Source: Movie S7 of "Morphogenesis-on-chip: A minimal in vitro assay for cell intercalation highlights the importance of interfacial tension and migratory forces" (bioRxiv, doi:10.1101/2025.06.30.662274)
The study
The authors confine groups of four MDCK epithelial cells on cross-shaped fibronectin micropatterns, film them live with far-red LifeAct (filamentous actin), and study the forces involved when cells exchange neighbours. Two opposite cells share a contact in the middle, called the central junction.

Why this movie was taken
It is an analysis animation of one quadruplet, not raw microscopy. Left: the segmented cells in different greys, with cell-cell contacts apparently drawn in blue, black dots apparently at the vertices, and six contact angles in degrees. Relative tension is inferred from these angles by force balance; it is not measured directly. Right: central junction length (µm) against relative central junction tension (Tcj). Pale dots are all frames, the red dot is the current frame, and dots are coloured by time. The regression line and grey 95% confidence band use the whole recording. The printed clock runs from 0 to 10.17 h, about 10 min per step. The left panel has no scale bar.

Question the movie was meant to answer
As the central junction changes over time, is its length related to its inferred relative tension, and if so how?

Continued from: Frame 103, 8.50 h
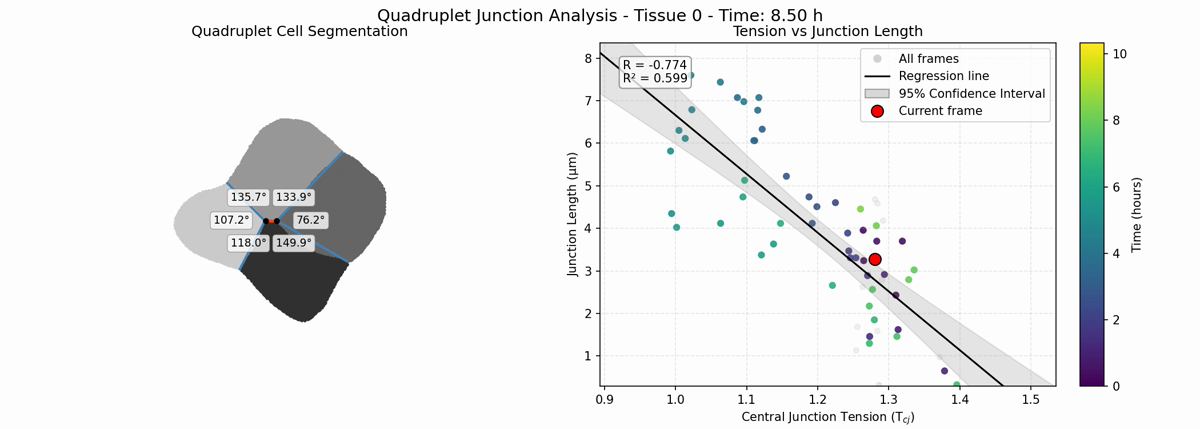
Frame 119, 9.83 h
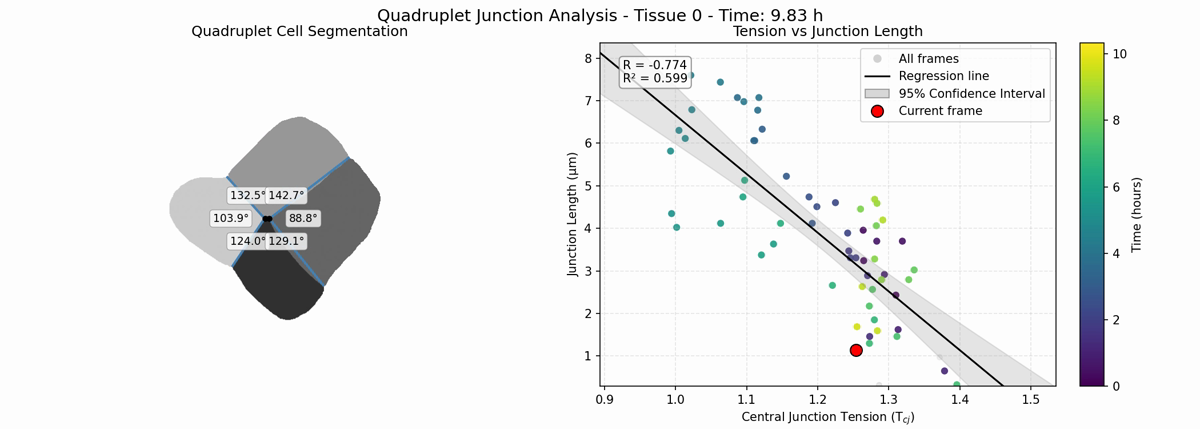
The newly paired cells keep their contact but fail to stabilise it. After a dip to 2.8 µm they stretch it back to about 4.7 µm by 9.00 h, then lose most of it, falling from about 4.2 to 1.6 µm between 9.17 and 9.50 h and to about 1.1 µm now. The exchange has lasted over 2.5 h, but the group is near the four-way state again and could reverse.

One of the paired cells, the original right-hand one, loses about a fifth of its footprint after 9.00 h, so its withdrawal may be undoing the contact. Inferred tension drifts from about 1.29 to 1.25 during the collapse, the opposite of what a rising relative pull would give. Reduced adhesion or inward shifts of the flanking cells could also explain the shortening. The right-hand cell's bulge past its lower contact shrinks as its angle opens from 76° to 89°, so earlier tensions were probably overestimated and the small fall may not be real.

Since 7.50 h this contact has varied about fourfold in length at nearly constant tension, with almost no correlation between the two. The overall negative trend therefore comes largely from the original contact's long, low-tension phase.

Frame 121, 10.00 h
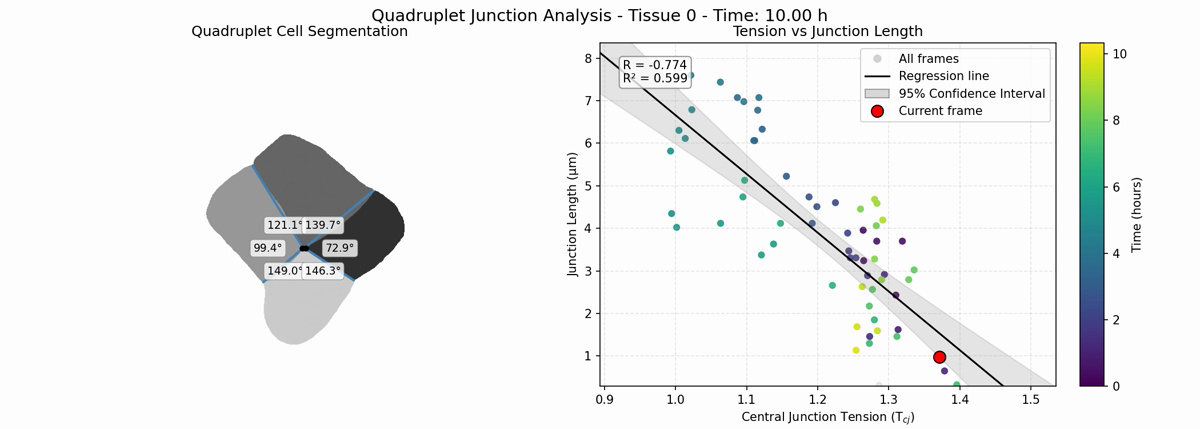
The quadruplet is back at the four-way state, and the original upper and lower cells are scored as touching across the centre, with the pair joined since 7.17 h parted. The group matches the previous frame turned about 90° counterclockwise, the view change expected when the analysis realigns to the original contact. One frame with a contact of about 1.0 µm does not yet show a lasting reversal: it could be a brief crossing or a segmentation error, as at 1.17 h.

This follows the newer contact's loss from about 4.2 to 1.1 µm since 9.17 h, so over 2.5 h of contact did not lock in the new partners. Both cells of that pair have also lost footprint in this step, as if drawing away from each other. Their adhesion and cortical actin may never have matured enough, or the two pairings may be almost equally favourable on this symmetric cross.

The jump in inferred tension from 1.25 to 1.37 compares different contacts and is not evidence of an actomyosin surge. The left-hand angles total about 370°, and without that excess the value would be about 1.32, near the four-way figure. Both upper contacts also curve away from their straight lines.

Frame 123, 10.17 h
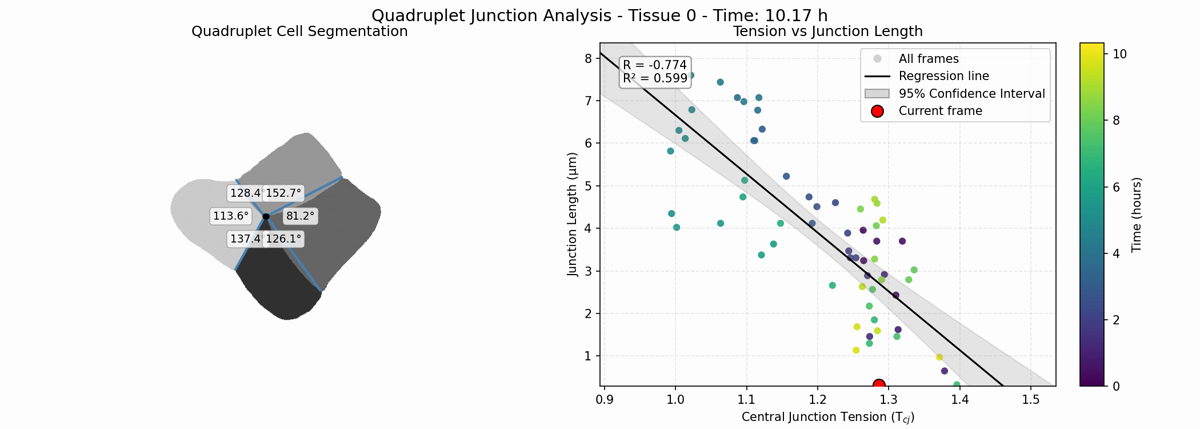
The quadruplet ends at the four-way state, with neither pairing secured. The group again appears turned about 90° clockwise, the view change expected when the analysis aligns to the pair joined from 7.17 to 9.83 h. That pair is now scored as touching again, so the 10.00 h pairing was at most a brief flip, or a segmentation error. The cells probably meet almost at a point, where small changes in pull, adhesion or traction decide the pairing. The original left-hand cell has lost about 30% of its footprint since 9.83 h, so it is either drawing in its free edge or its thin margin is no longer segmented.

The contact is only about 0.3 µm long and the left-hand angles total about 379°, so the fall in inferred tension from 1.37 to 1.29 does not show actomyosin relaxing.

Across the recording, longer contacts tend to have lower inferred tension (R = -0.774), but about 40% of the length variance is unexplained, and this last point lies far below the line. The trend pools two contacts and successive, non-independent frames, and geometry links length to angle, so it does not show that tension sets length.

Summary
Four MDCK cells on a fibronectin cross form a minimal tissue in which cortical pull, adhesion, neighbouring contacts and substrate grip probably together set the central contact's length. The original pair began close to the four-way state (2.4 µm, relative tension about 1.3) and flipped partners for one frame at 1.17 h, or was mis-segmented. It then extended its contact to about 7.6 µm by 4.50 h as inferred tension fell to about 1.02, while the right-hand cell lost about a third of its footprint. The contact lost about 3.6 µm by 5.50 h at nearly flat tension. It partly regrew by 6.33 h, then collapsed as tension rose from about 1.10 to 1.28 by 6.83 h and the lower cell drew back.

From 7.17 h the other pair met and kept its contact through 9.83 h, probably a real neighbour exchange. That contact reached about 4.7 µm but shrank again. The pairing apparently flipped at 10.00 and 10.17 h, leaving the quadruplet at the four-way state with neither arrangement secured.

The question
The movie answers partly. Longer contacts tend to have lower inferred relative tension (R = -0.774, R² = 0.599). The extension from 1.33 to 4.50 h and the collapse from 6.33 to 6.83 h show this best. The relation is not fixed: from 4.50 to 5.50 h the contact shortened without tension rising, and from 7.33 to 9.83 h the newer contact's length and tension were essentially uncorrelated.

Cause is not shown. The values match the central pull divided by the mean of all five contacts, so any symmetric four-way meeting scores about 1.31. Vertices spreading between fixed outer ends would alone give about half the fall from 1.27 to 1.02. Angles are inconsistent at 1.17, 7.17, 10.00 and 10.17 h; trimming their excess brings the first three, plotted at 1.37–1.40, close to 1.31. The regression also pools two contacts and successive frames of one quadruplet, so its confidence band is probably too narrow.

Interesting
First, the original contact lengthened and shortened along different paths: near 4 µm, tension was about 1.2–1.3 early but 1.0 at 5.50 h. Changes in cell spreading and skew accompanied this, so traction or adhesion may carry a memory of earlier states. I am moderately sure of the loop, not its cause; E-cadherin imaging with traction force microscopy, and laser cuts at matched lengths, could test it.

Second, the new pairing lasted over 2.5 h without becoming secure. In another quadruplet of this study, an exchanged contact grew to about 14 µm within 100 minutes and persisted, so the assay allows stable exchange. In the fly notum, exchanges often reverse (PMC5703647). Here the cross may make both pairings almost equally favourable, or the new contact may not mature. The instability is fairly clear, the reason a guess. Rectangular patterns and E-cadherin turnover measurements in many quadruplets would separate these.

Third, single cells drew back as contacts changed: the right-hand cell during the long extension, the lower cell before the exchange, and one of the new partners before its contact was lost. Withdrawal may move the vertices as much as pull along the junction does. The area changes are clear, though thin edges could be missed; their role is a guess that traction maps, or releasing one cell's adhesion, could test. The contact's ends were also often mismatched, most at 5.00 and 5.17 h (about 80° against 137°), which one average tension hides.

